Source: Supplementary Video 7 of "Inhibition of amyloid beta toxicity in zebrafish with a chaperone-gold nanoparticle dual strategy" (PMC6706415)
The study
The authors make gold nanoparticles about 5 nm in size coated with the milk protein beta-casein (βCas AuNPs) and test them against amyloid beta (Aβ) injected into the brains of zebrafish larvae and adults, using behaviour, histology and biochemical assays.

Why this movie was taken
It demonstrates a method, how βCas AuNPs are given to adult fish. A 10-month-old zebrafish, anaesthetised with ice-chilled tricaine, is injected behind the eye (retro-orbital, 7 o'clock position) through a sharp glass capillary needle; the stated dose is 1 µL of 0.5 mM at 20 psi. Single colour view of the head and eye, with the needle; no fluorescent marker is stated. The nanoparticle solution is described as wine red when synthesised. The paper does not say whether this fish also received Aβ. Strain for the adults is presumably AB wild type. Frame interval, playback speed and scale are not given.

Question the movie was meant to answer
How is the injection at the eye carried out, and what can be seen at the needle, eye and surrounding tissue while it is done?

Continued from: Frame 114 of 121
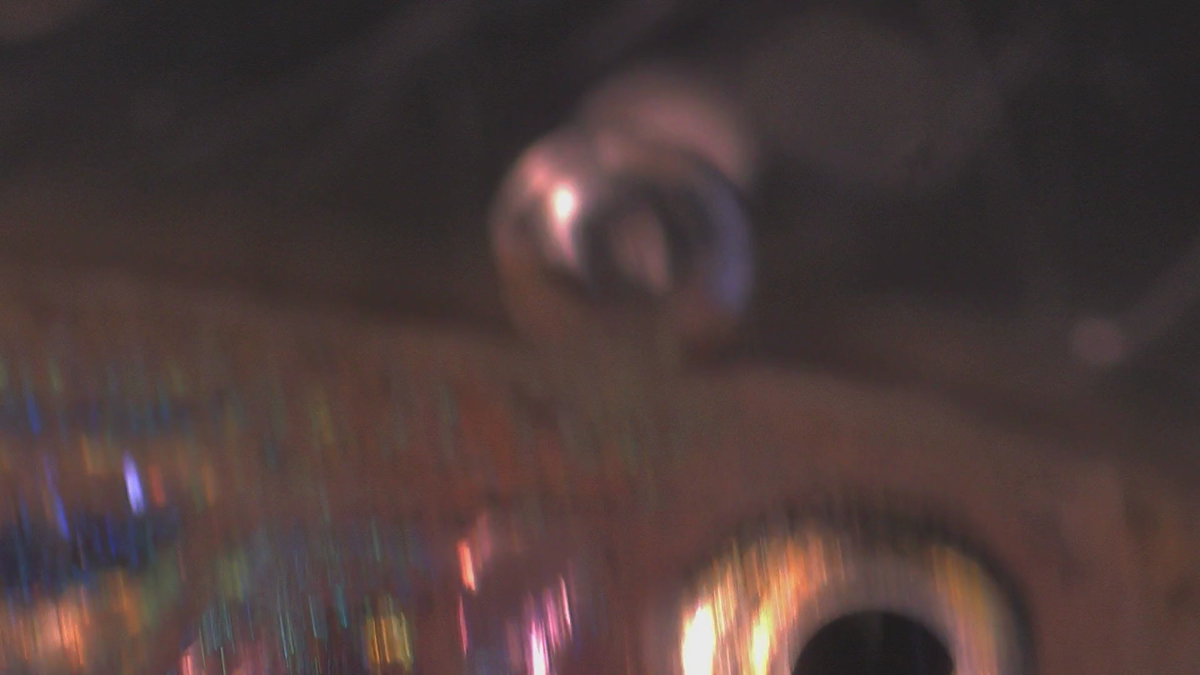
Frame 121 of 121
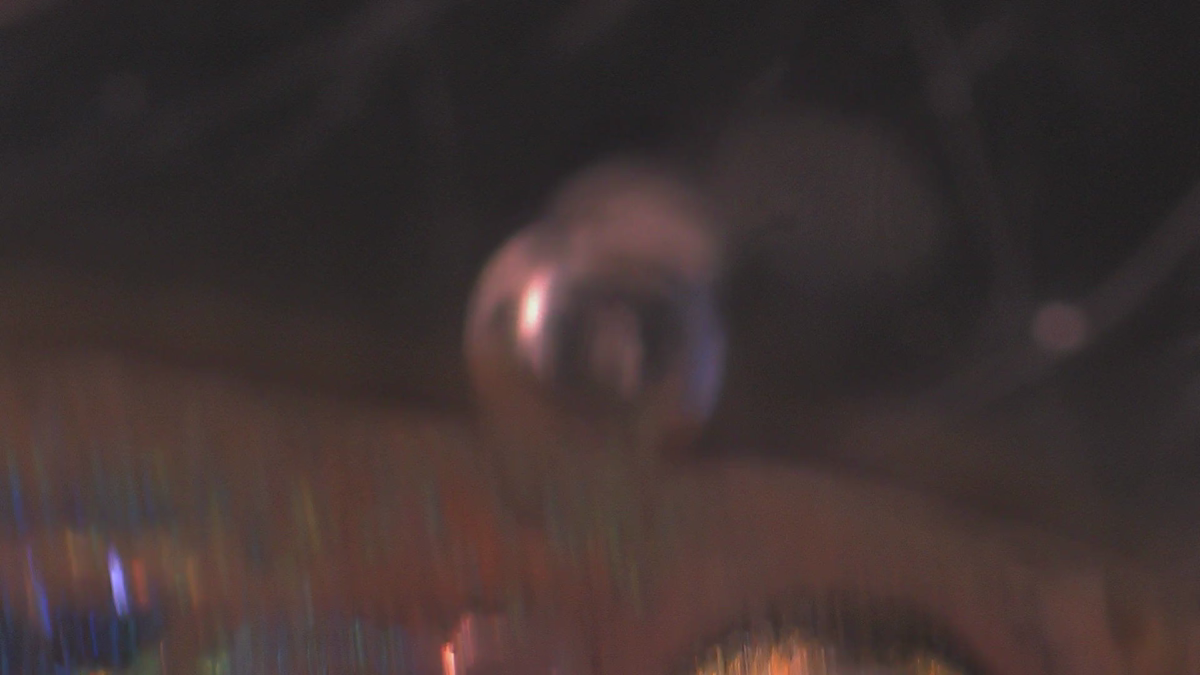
The anaesthetised fish is being lowered out of view in two bursts, with a near-pause between them, and this looks passive. Dorsal head and trunk drop by similar amounts without the trunk bending, as does the drop or bubble on the dorsal head, so the body is carried as one piece. A background speck does not descend with it, so the fish is moved relative to its surroundings, by handling or a shifting support; a smaller tailward drift is shared with the speck and could be the dish or camera. Fish movement is not excluded.

During the pause, melanophores on the dorsal eye and iridophores on the head and trunk stripes sharpen, then streak again, supporting motion blur. Reddish tissue behind the eye stays in place and resembles blood showing through thin tissue, not a spreading gold bolus.

The pupil and injection site end out of view. The movie therefore demonstrates needle placement, a yielding eye and a globe still full after withdrawal, but not delivery into blood, let alone brain.

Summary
An adult zebrafish under tricaine is injected at the eye, where the globe sits in soft tissue beside vessels that, in other work, carry injected material into the circulation. No time scale is given, so I use frame numbers. At frame 1 the capillary crosses the ventral iris. From about frame 8 to 37 the globe rolls ventrally, farther than the head moves, probably pushed by the needle against relaxed eye muscles. At frame 38 it springs back and by frame 59 nearly faces the viewer again, as stretched orbital tissue would, helped by head movement and perhaps partial needle withdrawal. The needle then slides (59–74), deepest near 62–68, with the pupil nearly fixed; another small roll and recoil follow by frame 80. The head jolts and rolls at 80–84, mostly carrying the globe with it. The capillary is withdrawn around 84–87, passes out of focus above the eye at 88–93 and then leaves view, with the globe full and the pupil dark. From 102 to 121 the fish is carried ventrally out of view, probably passively.

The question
The movie answers this partly. It shows the approach: a fine capillary reaches the ventral-posterior eye near 7 o'clock (frames 1, 62–68), the eye yields and recoils (8–44), and the needle leaves without globe collapse, pupil clouding or spreading haemorrhage (94–108). Entry is plausible from the recoil at 38 and the fine line reaching past the glint at 62–68, but a tip sliding over wet cornea could look the same. The tip is never seen to pass behind the globe. No wine-red bolus is convincing: the tint at 88 lasts one frame, as did a similar one at 17, so it is recording flicker. Ejection, dose, entry into blood and arrival in brain are not shown. In zebrafish embryos a drug given retro-orbitally was proposed to linger in interstitial fluid near the site (PMC7139549), so even a good injection need not act only through blood.

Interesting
First, the reddish ventral iris patch is striped at frames 1–7 and again at 83–87, then fills into a more even red at 88 as the needle is withdrawn, and stays so to 104. Native iris vessels or pigment seen at a new angle are likely, because the head shifts in the same step; a small bleed or trapped gold is possible. Imaging the same eye before and after vehicle or gold injection, then histology with silver enhancement, would separate these.

Second, the pupil has a slight ventral point with a dark line beneath it. Both are visible by frames 4–13, before the strong push, and again at 94–104, so the closed choroid fissure is likelier than injury; my confidence is moderate. Comparing the uninjected eye and sectioning both would test it.

Third, the head jolts at 80–84 and again at 102, the latter with no needle visible, yet I saw no clear opercular beat. From 113 on a background speck does not descend with the fish, so those late drops are the fish itself being moved, not the camera. Handling is likelier than residual reflexes under light anaesthesia; my confidence is moderate. Timed recording of opercular beats and muscle activity in a clamped fish, at graded tricaine doses, would tell.

